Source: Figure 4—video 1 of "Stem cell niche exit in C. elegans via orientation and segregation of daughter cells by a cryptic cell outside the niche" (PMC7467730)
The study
The authors image the gonad of living C. elegans hermaphrodites to ask how germ cells relate to the surrounding somatic cells: the distal tip cell (DTC), which is the stem cell niche, and the neighbouring gonadal sheath cell pair, Sh1. They use tagged membrane proteins, time-lapse imaging and RNAi.

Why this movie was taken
It follows germ cells that contact the DTC, near where it meets Sh1, in a worm without RNAi, lightly anaesthetised with tetramisole. Yellow is DTC membrane (lag-2p::mTagBFP::PLCδPH). Magenta is germ cell nuclei (histone, mex-5p::H2B::mCherry). Cyan is GFP::INX-9, a tagged gap junction protein marking Sh1 membrane and also seen as puncta on DTC processes. Single merged panel; the DTC is at the left, and Sh1 begins to the right of the arrowed cell. The arrow marks a dividing germ cell. Spinning disc confocal, 1000x. The methods give 5 min intervals for time-lapses; the caption gives no interval for this movie and no clock is visible. Some worm movement can occur. Scale bar 10 µm.

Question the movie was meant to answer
When a germ cell near the DTC and Sh1 divides, what happens to the daughter cells' positions and to the edges of the two somatic cells?

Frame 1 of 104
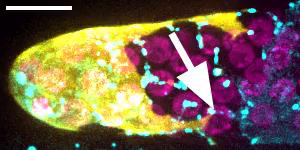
The distal tip cell (DTC) caps the blind end of the gonad and keeps the germ cells beneath it as stem cells. From other work, its membrane-bound LAG-2 activates the Notch receptor GLP-1 on germ cells it touches, so a daughter that loses contact may move toward differentiation, although constant DTC contact does not seem to be strictly required for the stem-like state (PMC7559772). Sh1 covers germ cells farther along, and somatic innexins such as INX-9 pair with germ cell innexins in gap junctions that support proliferation (PMC9473689). The experiment asks whether a division at the border between these somatic cells places daughters differently with respect to the niche, and whether the somatic edges move with them.

Here the DTC membrane forms a continuous cap over the most distal nuclei and sends processes proximally along both sides of the gonad. Between them lie germ cells without obvious DTC or Sh1 cover in this view. INX-9 puncta dot the processes and germ cell borders, probably at soma–germline junctions. The arrowed germ cell sits at the tip of one process, and the fainter INX-9 sheet of Sh1 begins about 5 µm beyond that tip. A line of INX-9 puncta along the cell's border nearly links the two, so a fine somatic projection may already touch it. Its histone signal still fills a rounded nucleus with a darker centre, probably the nucleolus; no metaphase plate is visible, so it has apparently not yet begun separating its chromosomes.

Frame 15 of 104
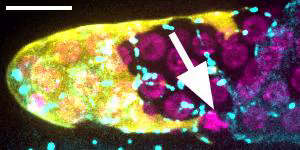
The arrowed germ cell has entered mitosis. Its histone signal has gone from a rounded nucleus with a dark nucleolar centre to a smaller, much brighter, irregular mass. The chromosomes have condensed and the nucleolus has probably disassembled, so this is likely prometaphase or metaphase. There is still one mass rather than two, so the sister chromatids have not yet visibly separated. Neighbouring germ cells keep rounded interphase nuclei, so this cell is dividing out of step with them. The spindle axis is not clear, so daughter placement cannot yet be predicted.

The DTC process still ends against the distal side of this cell, and the Sh1 edge still lies just proximal to it. Both edges shift slightly distally, but so do neighbouring nuclei and INX-9 puncta, which fits movement of the whole gonad. Mitotic entry has therefore not visibly pulled either somatic cell off its position. Any rearrangement would more likely come with anaphase elongation or cytokinesis.

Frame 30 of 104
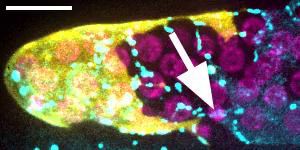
The arrowed germ cell has separated its chromosomes, and its daughters now sit differently relative to the two somatic cells. The single condensed mass has given way to two smaller, dimmer histone masses about 3.5 µm apart, which fits late anaphase or telophase; anaphase itself was not captured, and cytokinesis cannot be judged without a germ cell membrane marker. The axis is oblique, about 45° to the gonad's long axis, so one daughter lies distally against the DTC process tip at the margin of the gonad, while its sister lies more proximally and farther from that margin.

The proximal daughter's histone is now crossed by an INX-9 streak that was absent from the condensed chromosomes, and a thin strand joins the streak to Sh1. The main edge of the Sh1 sheet has not moved relative to the germ cell nucleus it already covers, so the streak is more likely a fine Sh1 projection or junctional plaque on this daughter than an advance of the whole sheet. No INX-9 is visible between the two daughters. The DTC process has not visibly extended or retracted. Notch signalling might thus come to differ between the sisters, but nothing here reports it.

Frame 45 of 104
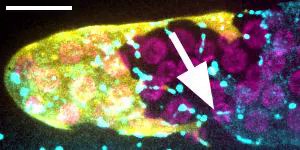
The daughters are leaving mitosis and settling apart at the somatic border, and the Sh1 sheet has begun to advance toward them. The proximal daughter's compact histone mass has become a larger, dimmer, rounder nucleus, as expected when chromatin decondenses and the nuclear envelope re-forms. Its sister is also dimmer and now lies about 1 µm more distally, overlapping DTC signal at the process tip. The two nuclei have moved from about 3.5 to 5 µm apart, probably through late spindle elongation and daughter growth, although movement in depth could contribute.

The distal daughter therefore keeps its association with the niche while its sister sits at the Sh1 edge. The INX-9 streak on the proximal daughter has sharpened into a discrete bar, which could be a junctional plaque or a fine Sh1 projection. Separately, the faint sheet now reaches the peripheral side of this daughter, its edge nearly 1 µm farther distal relative to the germ cell nucleus Sh1 already covered. The DTC tip has not clearly moved, so the gap between the two somatic cells has narrowed to a little over 3 µm. This is a small step, and a slight change in focus could contribute.

Beneath the distal cap, one nucleus has nearly doubled its histone brightness and lost its darker centre. It may be beginning to condense its chromosomes.

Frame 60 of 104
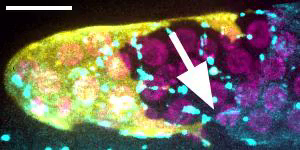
Sh1 now extends over the proximal daughter, while its sister stays with the niche. The short INX-9 bar has become a longer band along the proximal nucleus, and diffuse INX-9 spreads across the histone and joins the sheath. The sheet edge has moved about another 0.8 µm distally relative to a germ cell nucleus Sh1 already covered. That nucleus itself moved slightly proximally, so carriage by gonad movement cannot explain the step. General INX-9 haze has also risen, which may exaggerate the signal on the nucleus but should not move the edge.

The daughter contributes too: it lies about 0.5 µm closer to its covered neighbour, so it is shifting beneath the sheath as the sheath extends. The DTC tip is almost stationary, and the gap between it and Sh1 is now about 3 µm. The nuclei are nearly 6 µm apart, so most of their separation had already occurred. The sister is fainter and overlaps the forked DTC tip. Beneath the distal cap, the nucleus that brightened last time is now smaller and still bright, which could be condensing chromatin or a change in depth.

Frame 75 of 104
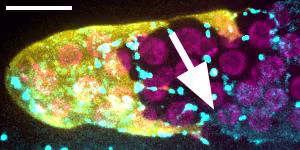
The proximal daughter has settled into an interphase-like state under an Sh1 edge that is still moving distally. Its nucleus is rounder and clearer, consistent with continued chromatin decondensation. The INX-9 band that ran along it has gone, and faint, mottled INX-9 now spreads over the nucleus, much as it does over neighbouring Sh1-covered germ cells. This supports sheet cover. The earlier bar may have been a fold or finger of Sh1 membrane that has since flattened or withdrawn, though a depth change could also have removed it.

A ragged Sh1 lobe edged with INX-9 puncta now lies along the peripheral side of this daughter. The edge is again about 0.7 µm farther distal relative to the covered neighbour, which has hardly moved, and the DTC process tip is still in place. Sh1 therefore approaches to about 2.5 µm from the tip without visible DTC retraction. Diffuse INX-9 in the remaining gap is weaker than last time, when haze was higher, so there is no sign that the sheet has filled it. Faint histone persists in the fork of the DTC tip and is probably the sister, but Sh1 contact with it cannot be judged.

The bright nucleus beneath the distal cap is dimmer and no separated chromosome masses are seen, so its brightening did not lead to a division that this view shows.

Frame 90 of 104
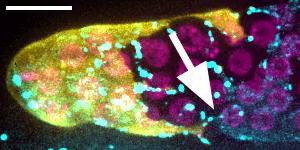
The proximal daughter stays in its interphase-like state under the distal margin of Sh1. Its nucleus is round and well defined, with mottled histone like its neighbours', and faint INX-9 sheet surrounds and partly overlaps it. Two INX-9 puncta now lie on or beside it, possibly gap junction plaques between Sh1 and this germ cell, though plaques shifting into focus would look the same.

Sh1 now ends in a clear, curved edge that wraps this daughter, and the edge has stopped gaining ground: its distance from the covered neighbour is unchanged, and it remains about 2.3 µm from the DTC tip. An INX-9 strand crosses the gap to puncta at that tip, so fine projections may still connect the two somatic cells. A trace of histone remains in the fork of the DTC tip, dimmer again, and is probably the sister. The other DTC process shifts proximally by up to about 1 µm together with an adjacent germ cell nucleus, so tissue deformation is likelier than outgrowth.

Beneath the distal cap, a compact, elongated histone mass has appeared where only a dim nucleus was seen before, with histone signal well above that earlier nucleus; it may be a metaphase plate. A large nucleus beside the other DTC process has also become clumpy, perhaps in early prophase, although overlapping nuclei could look similar.

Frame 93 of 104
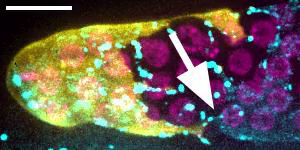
Nothing new is recorded here for the germ cells or the two somatic cells: this is the same time point as the last note, held on screen. The proximal daughter's round, mottled nucleus, the two INX-9 puncta beside it, the Sh1 edge wrapping it and the DTC process tip are therefore a single observation.

The stillness does not show that the daughter's Sh1 cover or the puncta persist, or that the somatic edges are stable. It also says nothing about whether the elongated histone mass beneath the distal cap will separate, so that mass remains only a candidate for mitosis. Every earlier time point was held in the same way, for about 15 movie frames, so each note before this one describes one snapshot. The division was thus sampled sparsely, which explains why anaphase was missed. From other work, germ cell mitosis lasts less than 6 min on average (PMC11706408), so at 5 min intervals condensed and separated chromosomes would be expected in successive snapshots, as seen here.

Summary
The DTC maintains germ cells as stem cells, from other work through LAG-2 signalling to the Notch receptor GLP-1, while Sh1 covers germ cells farther along and couples to them through innexins. This movie follows one germ cell between the tip of a DTC process and the Sh1 edge. It holds only seven time points, each shown for about 15 frames; no clock is shown, but at the 5 min interval given in the methods it would span about 30 min. At frame 1 the nucleus is in interphase. By frame 15 its chromosomes have condensed, and by frame 30 they have separated along an oblique axis into two masses about 3.5 µm apart. By frame 45 the nuclei are about 5 µm apart and decondensing, and by frames 60–90 nearly 6 µm. The distal daughter stays at the forked DTC tip, fading to a trace of histone by frame 90. The proximal daughter acquires INX-9 signal and ends with a round, interphase-like nucleus wrapped by the Sh1 edge. From frame 45 to 75 that edge advances about 2 µm relative to a germ cell it already covered, then holds. Neighbouring nuclei stay mostly in interphase, with a possible metaphase plate beneath the cap at frame 90. Tissue shifts of about 1 µm fit gonad deformation.

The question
The movie answers most of it for one cell. The division places the daughters differently across the somatic border: one remains beside the DTC process tip, while its sister comes under Sh1 (frames 60–90, compared with frame 1). The DTC tip neither clearly extends nor retracts. The Sh1 edge does move: its gap to the DTC tip narrows from about 5 µm at frame 1 to about 2.3 µm at frame 90, and it moves distally even when the covered neighbour does not. The proximal daughter also moves, ending about 2 µm closer to that neighbour than the mother was. Sh1 growth and daughter displacement therefore both contribute, although focus changes could affect the exact distances. Most of the Sh1 advance follows chromosome separation, but its cause is not shown. The distal daughter's lasting DTC contact is unproven because its nucleus fades. This is one division, without a germ cell membrane marker or fate reporter, so different positions do not show different fates. Other work disputes that Sh1 position affects GLP-1 signalling or stem cell exit (PMC9473689).

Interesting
1. INX-9 forms a streak, then a bar or band, on the proximal daughter (frames 30–60), is diffuse by frame 75, and appears as two puncta by frame 90. A fine Sh1 projection may touch this daughter before the sheet follows, and junctions may then be rebuilt. A companion movie of the same study shows Sh1 sending puncta-bearing fingers toward the DTC. Confidence is low, since a fold or focus change could explain it. Full z-stacks with a tagged germline innexin and a separate Sh1 membrane marker would test this.

2. INX-9 puncta line borders of apparently uncovered germ cells throughout. They may sit on DTC or sheath membrane too thin to detect. Whether such cells are truly bare is disputed: one group confirms bare regions in the wild type (PMC9473689), while another suspects unannotated thin somatic processes (PMC9467509). The puncta are clear, but that explanation is only moderately likely. Brighter membrane markers, super-resolution or electron microscopy could decide.

3. The division axis runs obliquely across the DTC–Sh1 border. Companion movies of the same study show other border divisions that also place one daughter nearer the DTC, so somatic contacts might orient the spindle. This movie adds one case and could be chance, so confidence from it is low. Spindle angles could be measured in many divisions with tubulin and germ cell membrane markers, at and away from the border, then after Sh1 ablation.

